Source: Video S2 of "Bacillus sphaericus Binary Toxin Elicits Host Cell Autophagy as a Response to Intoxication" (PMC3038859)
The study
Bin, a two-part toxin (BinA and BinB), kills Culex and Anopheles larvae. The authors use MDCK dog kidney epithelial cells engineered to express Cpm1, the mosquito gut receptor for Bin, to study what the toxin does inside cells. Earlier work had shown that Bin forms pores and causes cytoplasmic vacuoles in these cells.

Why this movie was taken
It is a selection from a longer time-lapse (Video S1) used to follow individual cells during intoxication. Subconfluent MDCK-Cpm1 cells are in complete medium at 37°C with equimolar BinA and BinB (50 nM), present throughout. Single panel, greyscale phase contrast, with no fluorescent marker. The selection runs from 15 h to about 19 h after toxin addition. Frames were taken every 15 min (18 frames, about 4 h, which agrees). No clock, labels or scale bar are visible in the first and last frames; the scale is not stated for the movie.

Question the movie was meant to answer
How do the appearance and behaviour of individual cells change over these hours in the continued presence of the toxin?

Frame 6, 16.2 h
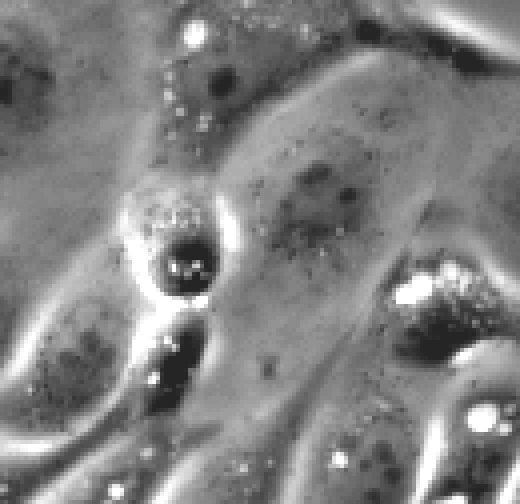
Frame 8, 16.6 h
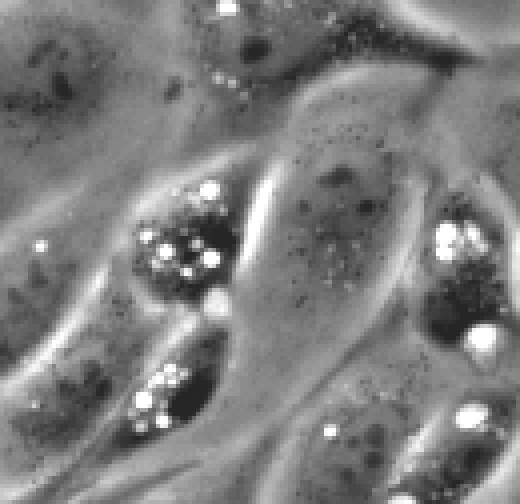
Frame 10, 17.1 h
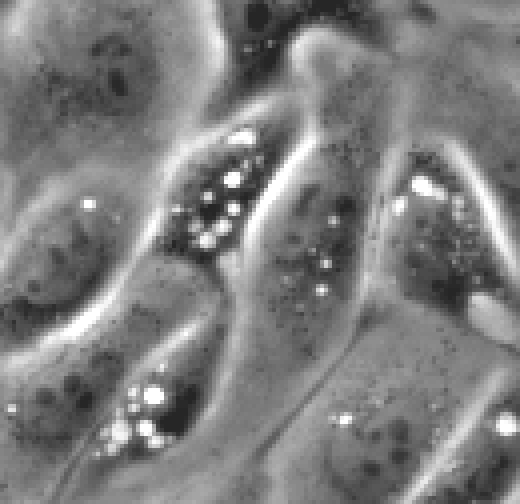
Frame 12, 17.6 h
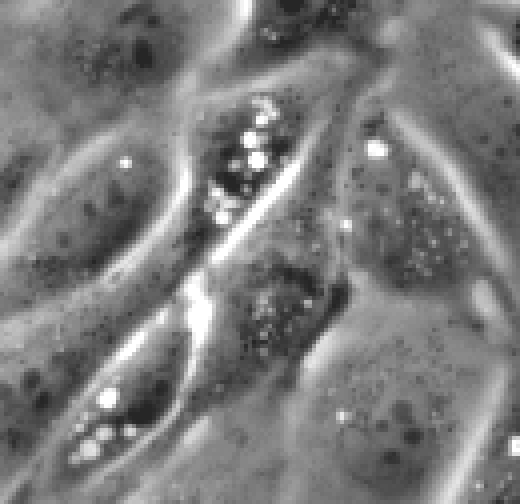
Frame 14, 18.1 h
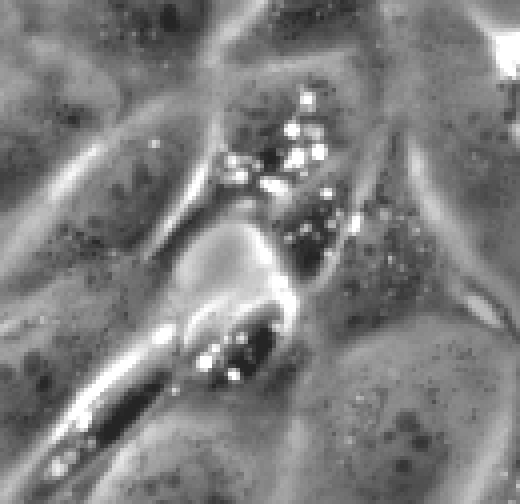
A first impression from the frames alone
Large vacuoles are lost within hours with toxin still present, so each cell seems to go through a vacuolation pulse. Frames: the compact cell has several large vacuoles at 15.7-16.6 h, one conspicuous vacuole plus tiny vesicles at 17.6 h, and is flat with only tiny vesicles by 19.0 h. The first upper daughter rises from 16.2 h, stays full to about 18.1 h and is much reduced at 19.0 h. Inference: growth takes under an hour and clearance follows about 2-3 h after division, which suggests active resolution (membrane retrieval, lysosomal or autophagic processing, pore loss) or loss of surface receptor. Recovery without washout is not explained by the background.

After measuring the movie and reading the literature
Toxin-induced vacuoles usually vanish within hours, toxin present
Six of nine toxin-treated cells that we followed lost their large bubbles within hours although the toxin was never washed out, which the source paper already reports, while two refilled and one stayed full.

The claim is that cells lose large vacuoles within hours while Bin is still in the medium, so that each cell goes through a pulse. The loss is real; 'each cell' is not.

Both named cells lose most of their vacuoles. In the right-hand cell bright vacuole area falls from about 1660 pixels at frame 4 to under 100 by frames 14-17; in the first upper daughter it falls from about 1700 at frame 13 to about 250 at frame 18. A second-division daughter rises from about 130 to nearly 3000 in those last frames. Overall brightness and sharpness are steady. This is projected area in one focal plane; without z-stacks, volume is untested.

Video S2 is a crop of Video S1, so the same cells can be followed longer. Of six daughters of three divisions, five clear to remnants, about 3-5 h after division. The sixth shrinks and then partly refills. Of three further vacuolated cells looked at, one clears, one refills and ends phase-bright, and one stays vacuolated from about 19.25 h to the end at 24 h. In total 6 of 9 clear; cells were picked by eye, so this is no rate. S1 also shows that the right-hand cell had recently divided from a parent that was already vacuolated. S3 and S4 end too early to test clearance.

Cause is not seen in this movie. Toxin exhaustion is unlikely alone, since vacuoles still form at 18-22 h, but toxin already inside cells could contribute. Receptor loss cannot be judged, and there is no toxin-free movie.

The source paper already reports the finding: vacuolation is transient, 'could be reversed within a few hours' in individual cells, and recurs after division, with toxin present throughout. Fig. 3A plots the decline and Fig. 3B prints this movie. The authors favour autophagy acting on swollen autolysosomes: starvation cleared vacuoles in about 2 h and feeding restored them, with autolysosomal markers on the vacuoles. That supports the mechanism in general, not in these cells. In Ag55 mosquito cells vacuoles are instead followed by degradation, so the reversal should not be extended beyond MDCK-Cpm1.

What is left is small: rough clearance times, and two cells that appear to refill without dividing, which rests on weak, low-resolution evidence. The finding is genuine but is a stated result of the source paper, so interest is low.

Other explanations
1. Defocus or flattening, about 5%. For: R flattens as it clears. Against: nucleoli and tiny vesicles stay sharp and other cells fill in the same frames. Untested by z-stack.

2. Fusion with conserved volume, under 5%. Against: total projected area falls and no larger vacuole remains. Volume not measured.

3. Toxin exhausted in the medium, about 5% as sole cause. Against: new vacuolation at 18-19 h and about 21.5-22 h. After washout into complete medium vacuoles still rose for about 2 h and took up to 48 h to go, too slow for clearance in 3-5 h. For: internalised toxin handed to daughters (Fig. 7C) could drive new vacuoles without fresh toxin, and some late divisions in S1 (about 22-22.75 h) show little vacuolation by eye. Not excluded as a contributor.

4. Loss of surface receptor: cannot tell. Cpm1 and toxin are internalised together; no surface time course found. Refilling in two cells argues weakly against lasting loss.

5. Swelling after mitosis independent of toxin, about 5%. Not tested: no untreated movie.

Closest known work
Nearest: PMC3038859 (the source, opened). Same cells, toxin and movie, and states the finding. Left as new: only rough per-cell timing and the counts here.

PMC11359365 (opened by keyword): Bin on Ag55 mosquito cells; vacuoles appear and are followed by cell degradation, the opposite outcome; no reversal in the passages read.

PMC8073846 (opened by keyword): Bin on human liver cells; no reversal in the passages read.

PMC8402332 (review, opened by keyword): cites the source for pores and autophagy; no reversal in the passages read.

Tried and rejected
Rectangular-box bright-spot measurement rejected because it took in edge halos and clipped large vacuoles; replaced by outlines. 'R cleared without ever dividing' rejected from S1. 'Every cell goes through a pulse' rejected: 6 of 9. Toxin exhaustion as sole cause judged unlikely. An automatic count over all S1 cells was not attempted: the cells are small, crowded and moving. Literature searches found no independent report of reversal closer than the source.

